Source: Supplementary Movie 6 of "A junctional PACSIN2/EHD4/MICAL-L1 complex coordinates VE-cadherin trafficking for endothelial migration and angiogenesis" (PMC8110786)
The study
The authors examine how endothelial cells move together, using cultured primary human umbilical vein endothelial cells (HUVECs) and mouse retinas. They reduce or remove proteins linked to membrane curvature and trafficking, and study cell-cell junctions, migration and vessel sprouting. One of these proteins is EHD4, an Eps15 homology domain trafficking protein.

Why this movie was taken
It is a scratch wound assay. Confluent HUVEC monolayers on fibronectin were scratched with a pipette tip, leaving a cell-free band between two cell sheets. Three separate wounds are shown side by side: left, shControl (non-targeting shRNA); middle, shEHD4 E1; right, shEHD4 E10 (two different shRNAs that deplete EHD4). Imaging is phase contrast with a 10x objective; there is no fluorescent marker, and grey levels do not report any protein. Frames are 10 min apart; the clock at top left runs from 00:00 to 08:00 h. No scale bar is visible in the first and last frames.

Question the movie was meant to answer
How do the cells at and behind the wound edges move over time, and does this differ between control cells and cells with each EHD4 shRNA?

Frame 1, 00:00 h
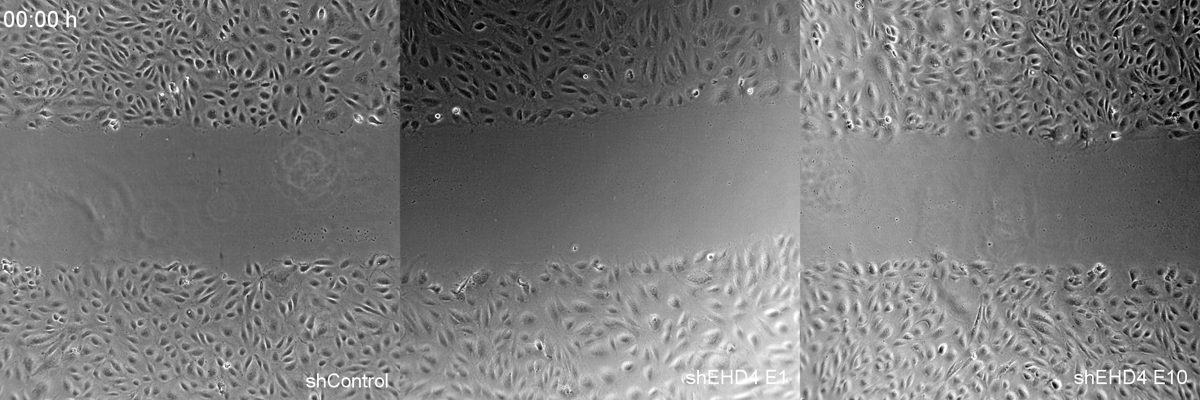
HUVECs line vessels as a one-cell-thick sheet, bound to each other by VE-cadherin junctions coupled to actin and to fibronectin by integrins. A scratch removes neighbours on one side, and in endothelial monolayers the edge cells typically respond by extending Arp2/3-driven lamellipodia into the space, while cells behind follow, keeping and remodelling their junctions so that pulling and guidance pass back through the sheet. EHD4, a membrane-remodelling ATPase of endocytic trafficking, could influence this by controlling junctional membrane and cadherin turnover. Depleting it with two different shRNAs tests whether sheet advance, or the cohesion between leaders and followers, depends on it.

At 00:00 all three populations have just been wounded. Each forms a sheet of spindle to polygonal cells on both sides of a cell-free band whose width differs from control by less than a tenth. The sheets are less well matched in density: shEHD4 E1 has larger cells and roughly a quarter fewer of them per area than shControl, while shEHD4 E10 is only slightly sparser. Edge cells have no obvious broad protrusions; some lie beside curled, torn material, as expected from mechanical injury and retraction, and others are rounded and phase-bright, from damage or mitosis. Cells farther back show no shared orientation toward the wound. Phase contrast shows thick cell bodies well but thin lamellae poorly. No EHD4-dependent difference in migration is evident yet.

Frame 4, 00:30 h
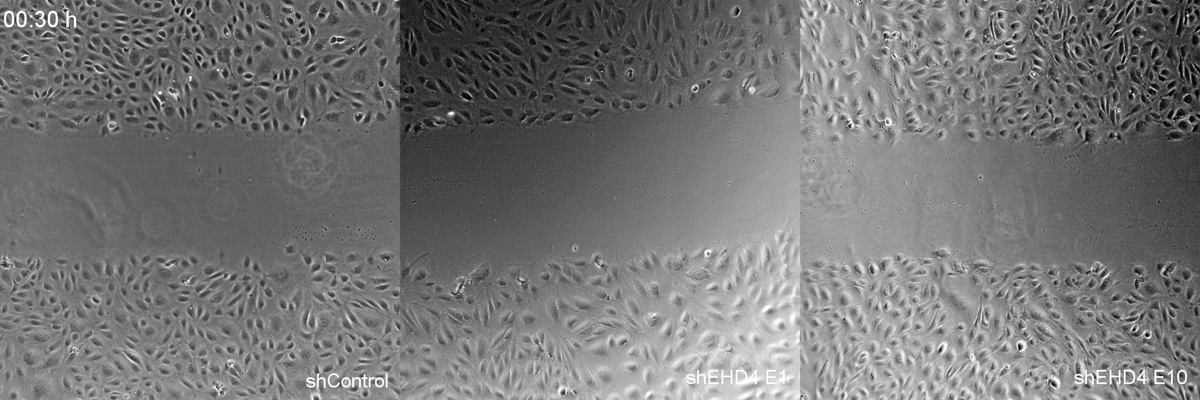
The sheets are in the early response to wounding: edge cells are spreading into the space, while wholesale advance has barely begun. In shControl, cell bodies at the upper edge shift only a fraction of a cell length toward the gap, and a faint, thin margin moves slightly farther ahead of them. This probably reflects lamellipodia gripping fibronectin through new integrin adhesions before the heavier cell body follows. The opposing shControl edge also creeps inward, whereas cells behind show no clear shared alignment yet.

Both EHD4-depleted sheets narrow their gaps slightly too, by about the same few per cent as control, so no difference can be read at 30 min.

Division proceeds beside the wound. Near the shControl edge a bright cell probably divides, appearing as a pair at 00:10 and then flattening. At the upper shEHD4 E10 edge a round cell is clearly paired at 00:20, and two flattening daughters lie side by side by 00:30.

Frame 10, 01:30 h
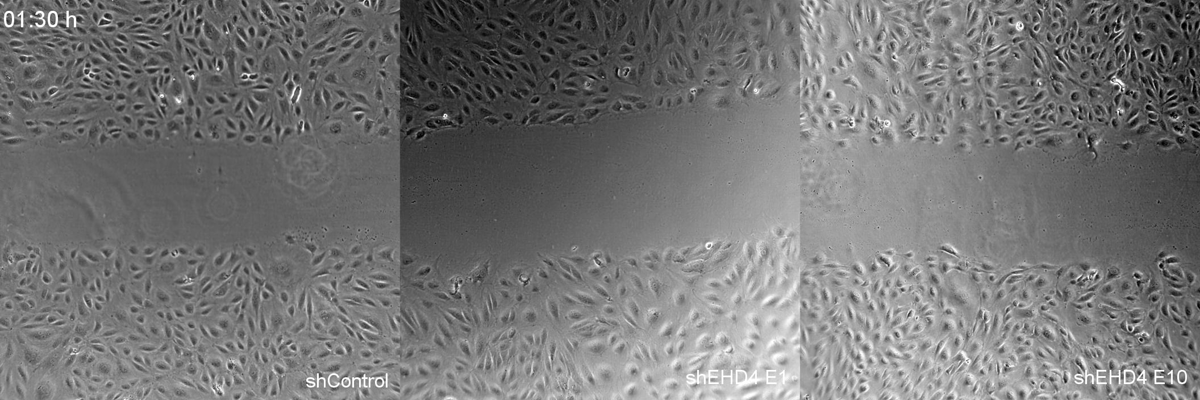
The wound response has moved from edge spreading to sheet advance: cell bodies now follow their thin margins into the gap. In shControl both edges move inward and stay fairly even, so leaders advance without visibly tearing away from the cells behind, and the gap is down to about 83% of its starting width. Lamellipodial traction on fibronectin, passed back through VE-cadherin junctions, would explain this, though neither is visible here.

Both EHD4-depleted sheets advance about half as far, leaving about 90% (shEHD4 E10) and 92% (shEHD4 E1) of their gaps. In shEHD4 E1 the upper front is the slower one; the lower front gains more, even though torn material still clings to part of it. The two shRNAs therefore agree from the start of real sheet movement, which makes an EHD4 effect plausible, although each is a single wound and the shEHD4 E1 sheet is sparse.

A cell near the lower shEHD4 E1 edge rounds up at 00:50, is two cells by 01:10 and two flattened daughters by 01:30, so EHD4-depleted cells complete division while the sheet advances slowly.

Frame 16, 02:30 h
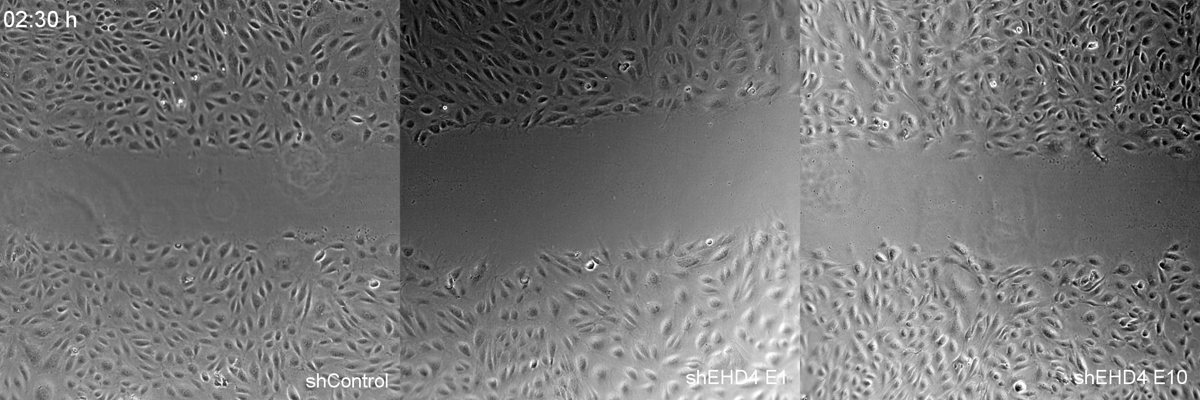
The control sheet keeps advancing by coordinated crawling, with no sudden acceleration and no clear escape of leader cells. In shControl both edges gain a further fraction of a cell length and remain nearly continuous, leaving about 70% of the gap. Just behind the lower edge, spindle cells shift toward the gap while keeping close to their neighbours, so movement is not confined to the first row. A large, flat cell among them moves forward only a little as smaller cells rearrange around it. Junction-transmitted pulling could explain this, but followers crawling on their own would look similar.

Both EHD4-depleted sheets again gain only about half the control distance, leaving about 83% of the gap in shEHD4 E10 and 87% in shEHD4 E1. The lower shEHD4 E10 front looks more uneven, with single cells projecting, while the upper shEHD4 E1 front barely moves. The two shRNAs thus share a slower advance, though the fronts that lag differ.

Cells round up in all three sheets, probably for mitosis: two near the lower shControl edge by 02:30 and one in shEHD4 E1 from 02:10. One at the upper shEHD4 E10 edge is round at 02:00 and starts to split at 02:20; two flattened daughters remain by 02:30.

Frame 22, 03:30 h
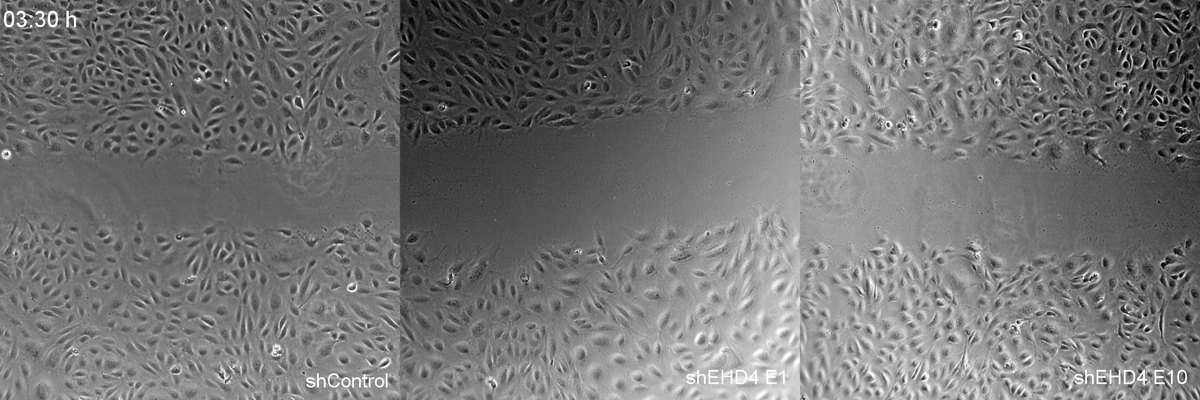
The control sheet is still closing by steady crawling, with follower cells now recruited into the same movement. Both shControl fronts advance by a similar small step and stay nearly continuous, leaving about 57% of the gap, and since 01:30 some 80–90% of the followers behind them have drifted toward the wound, a larger share than in the first 90 minutes. That is the pattern expected if guidance spreads back from the edge.

The EHD4-depleted sheets keep to about half the control pace, leaving 76% (shEHD4 E10) and 81% (shEHD4 E1). In shEHD4 E10 the followers are motile, but only about two thirds move woundward and the lower front is ragged. In shEHD4 E1 the lower front moves: edge cells at one end advance behind thin, pointed lamellae, and spindle cells behind the front line up with their long axes toward the gap. Its upper front almost stands still although its cells extend fine processes. Torn material lies on the lower, faster front, so local obstruction cannot account for the whole lag.

Division continues during migration: near the lower shControl edge a cell is round by 02:50, looks paired at 03:10 and is no longer bright by 03:20. The shEHD4 E1 cell that rounded at 02:10 loses its brightness by 02:40, supporting mitosis, whereas a neighbouring bright ring persists throughout and is probably a damaged cell or debris.

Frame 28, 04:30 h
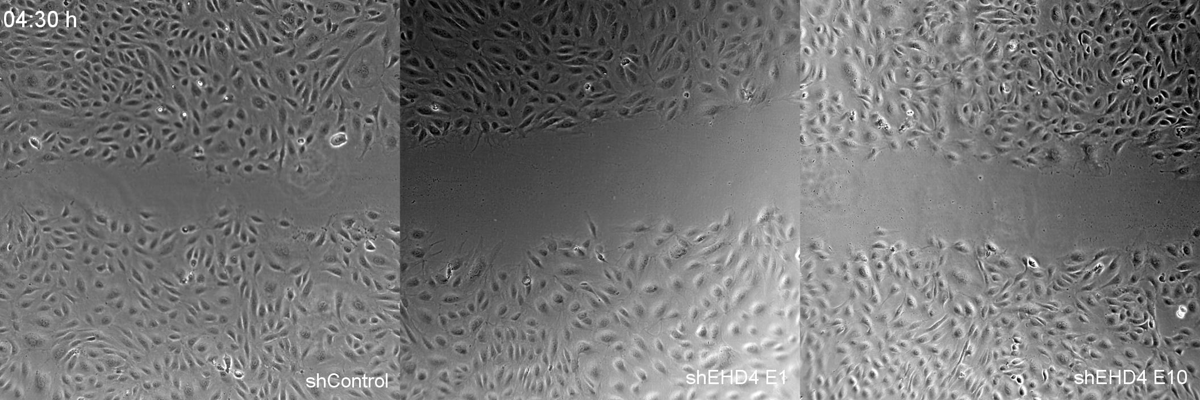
The control sheet is well ahead, and the distance keeps growing because its pace does not drop. Both shControl fronts advance by roughly half a cell length and stay broadly continuous, while several rows behind them shift the same way, so sustained traction at the edge is matched by follower movement. On the upper front, a thin margin spreads ahead of the cell bodies, probably a lamella gripping fibronectin. About 43% of the control gap remains.

Both EHD4-depleted sheets gain about half as much over this hour, the same slow pace as before, leaving roughly 69% in shEHD4 E10 and 75% in shEHD4 E1. In shEHD4 E10 the two fronts contribute about equally. Protrusion is not absent: a spindle cell on the lower shEHD4 E1 front stretches into the gap, and cells on its slow upper front hold fine processes out. Slower closure with both shRNAs fits a role for EHD4 in turning over the junctions that guide followers, but single wounds cannot establish this.

Division accompanies advance: near the upper shControl front a round cell looks divided at 03:40 and flattens by 03:50. In the lower shEHD4 E10 sheet two cells round up by 04:00, and they are paired by 04:20 and 04:30, so depleted cells complete mitosis.

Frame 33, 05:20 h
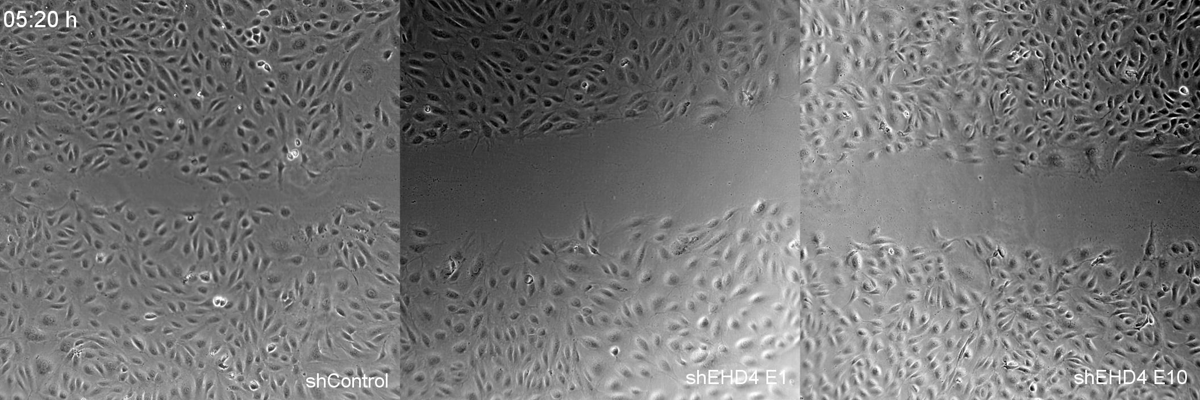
The control sheet keeps closing by a broad lamellar push rather than by single escaping leaders, and a dividing edge cell takes part in it. A flat cell at the upper front that had rounded up after 04:00 starts to flatten by 04:40, and by 04:50 two nuclei lie side by side where it stood. A thin margin with a dark rim spreads directly ahead of them, about a cell length beyond the nuclei by 05:20. The daughters therefore probably make much of this margin: they respread toward the free space, and the rim suggests an actin-rich ruffle. Only about 28% of the control gap remains, and the fronts already seem to touch at one end of the wound.

Both EHD4-depleted sheets keep their slow pace, leaving about 64% (shEHD4 E10) and 70% (shEHD4 E1). On the lower shEHD4 E10 front one cell stretches into a long spike by 05:10, and another moves ahead of its neighbours on a narrowing connection. shEHD4 E10 followers travel nearly as far per hour as control followers, but little more than half drift woundward, against over 80% in control. In shEHD4 E1 the spindle cell remains extended and an upper-edge cell inches forward behind its processes. Steering and coordination therefore seem more affected than protrusion.

Control division continues elsewhere: a lower cell is paired at 05:00, and one at the upper front rounds by 05:10 and is paired at 05:20.

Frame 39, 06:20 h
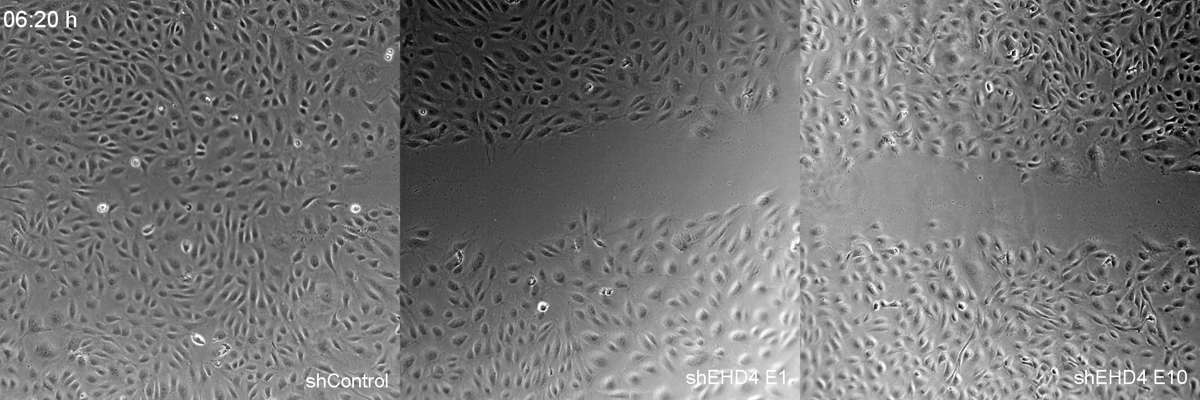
The control sheets are switching from advance to joining. The two shControl fronts meet along much of the wound, leaving only narrow clear stretches, as edge cells and thin lamellae cross the last space from both sides. Behind the lower front, spindle cells stay aligned toward the wound, so followers keep a shared direction up to closure. In other endothelial monolayers, such contacts mature into VE-cadherin junctions and suppress further protrusion; phase contrast cannot show whether that has begun here.

Both EHD4-depleted sheets go on narrowing their gaps at the same slow rate, to about 58% (shEHD4 E10) and 64% (shEHD4 E1). Some of their edge cells act singly. In shEHD4 E10 the long spike on the lower front retracts by 05:40 and its owner flattens along the edge, while another cell breaks clear of the lower front and sits alone in the gap. In shEHD4 E1 a large, flat upper-edge cell moves ahead of its neighbours, and elsewhere on that edge a cell advances behind lengthening processes. Individual cells can thus enter the space without the row behind keeping up, which suggests weak leader-follower coupling, although thin contacts may be missed.

Proliferation alone probably does not explain the gap: a shControl cell beside the lower front rounds by 05:40 and is paired at 06:10, but in shEHD4 E1 one cell rounds at 05:50 and another is paired by 06:20.

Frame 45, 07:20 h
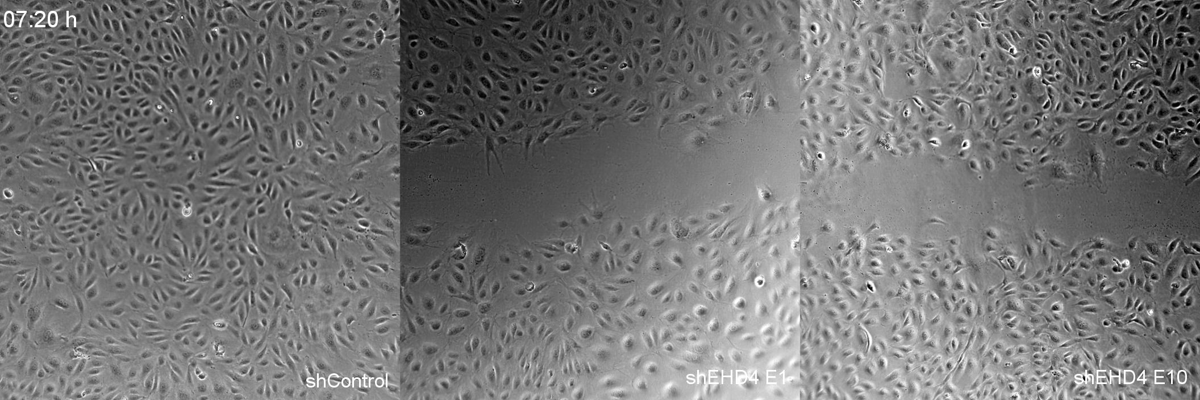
The control sheet has essentially finished closing: by 07:20 the two edges read as one monolayer, with only thin lamellae still spreading across a sparse patch at one end of the field. Small rearrangements continue across the former gap, where neighbours pack more closely. Some followers below the seam still point toward it, so polarity outlasts the free edge. New VE-cadherin junctions probably stabilise the contacts, but phase contrast cannot show this.

Control cells also divide in and beside the seam: one there is round by 06:40 and paired by 07:00, another rounds by 06:50 and is paired by 07:10. Daughters may help fill the space, although crawling brought the fronts together.

Both EHD4-depleted fronts keep creeping forward and leave wide gaps, about 53% in shEHD4 E10 and 59% in shEHD4 E1. On the upper shEHD4 E1 edge the cell with long, slender processes carries its body forward behind them. On the lower edge another cell pushes out a fan of finger-like processes and moves past the older spindle cell into the gap, while the cells around it stay behind. Traction by single cells therefore works, and the shortfall lies more in drawing neighbours along. The previously rounded shEHD4 E1 cell is paired by 06:40, confirming that division continues after depletion.

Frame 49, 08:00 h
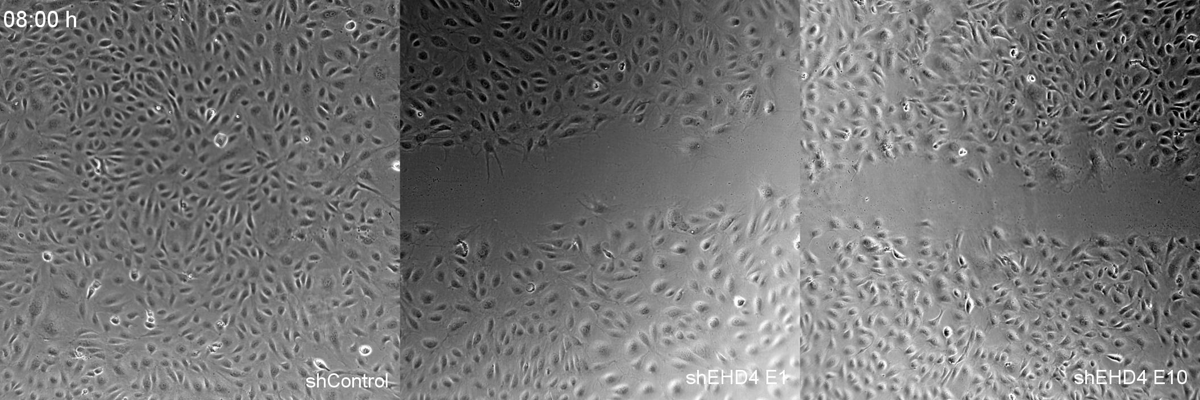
The control monolayer has moved from closure to local remodelling and division. No free edge reopens in shControl, and its cells shift past neighbours in different directions, though some spindle cells near the former gap keep their orientation. Loss of free edge has therefore ended net advance without halting motility. Control cells also keep entering mitosis: one near the seam rounds by 07:30 and is two flattening daughters by 07:50, another is paired at 07:40, and several more below round by 07:50–08:00. Contact inhibition has evidently not yet suppressed division.

Both EHD4-depleted fronts are still creeping at their earlier slow pace and leave about half the original gap open at 8 h, 49% in shEHD4 E10 and 55% in shEHD4 E1. In shEHD4 E1, the cell with slender upper-edge processes is still moving forward behind them, and the fan-shaped cell on the lower front stays ahead of its neighbours. A round cell in the lower sheet divides by 07:50 while another remains round, so the cell cycle runs on. Slow but unbroken advance with two shRNAs points to impaired collective movement rather than a late arrest, possibly through faulty turnover of the junctions linking leaders and followers. Replicate wounds and labelled junctions would be needed to establish the mechanism.

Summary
Endothelial cells close a wound by crawling as a connected sheet. Edge cells typically spread lamellipodia onto fibronectin, while junctions to the cells behind pass on pulling and direction. At 00:00 all three sheets bordered gaps of similar width, though the shEHD4 E1 sheet was sparser. At 00:30 they were indistinguishable. From then on shControl advanced steadily on broadly continuous fronts, while both EHD4-depleted sheets moved at a little under half its pace; at 01:30 the gaps stood at about 83% (control), 90% (shEHD4 E10) and 92% (shEHD4 E1). Control followers increasingly moved toward the wound, the fronts met along much of it by 06:20 and essentially formed one sheet by 07:20, after which cells shifted locally and kept dividing. The depleted fronts never stalled, but still left about half the gap at 08:00. Their cells extended processes, sometimes entered the gap singly, and completed division with both shRNAs. EHD4 therefore probably supports coordinated, directed advance more than protrusion itself. Junction turnover is one plausible route: follower coordination in endothelial sheets depends on asymmetric VE-cadherin junctions and their remodelling (PMC13404086). Phase contrast cannot show this.

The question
Control edge cells advance steadily from both sides, followers move with them, and the gap closes between about 05:20, when one end meets, and 07:20. With either EHD4 shRNA the fronts gain less ground from the first 90 minutes on, and the gap stays open at 08:00. Behind the edge the two shRNAs differ: between 03:30 and 05:30 over 80% of control followers drifted woundward, against under 60% in shEHD4 E10, whose cells travelled nearly as far but in less consistent directions. shEHD4 E1 cells moved more slowly, with the lower sheet directed and the upper front lagging. The 01:30, 04:30, 06:20 and 08:00 frames show the difference best. The movie clearly shows slower closure in these wounds, but answers the question only partly, because each condition is one wound and lower density, torn material and uneven illumination complicate shEHD4 E1.

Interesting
First, shEHD4 E10 cells are motile but poorly steered: the share of followers heading for the wound falls over time, while in control it rises. Guidance from leaders may not be relayed if asymmetric junctions turn over badly. Confidence is moderate for the motion, low for the cause. Nuclear tracking with VE-cadherin and Golgi markers in replicate wounds, with shRNA-resistant EHD4 rescue, would test it.

Second, single depleted cells enter the gap ahead of their neighbours: one leaves the lower shEHD4 E10 front before 06:20, and a flat cell and a cell with finger-like processes do so in shEHD4 E1. Leader-follower coupling may be weak, or the sparse shEHD4 E1 sheet may simply release cells more easily. Confidence is low to moderate, because few cells do this and thin contacts can be missed. Density-matched mosaics of control and depleted cells would separate these.

Third, control cells still round up and divide at 07:30–08:00, after the sheet has closed, while some near the seam stay aligned. Growth arrest and loss of polarity may both lag behind contact. The divisions are fairly certain, the lag less so. Longer imaging with FUCCI, YAP and Golgi markers, plus mitomycin C, would test this and whether division aids closure.

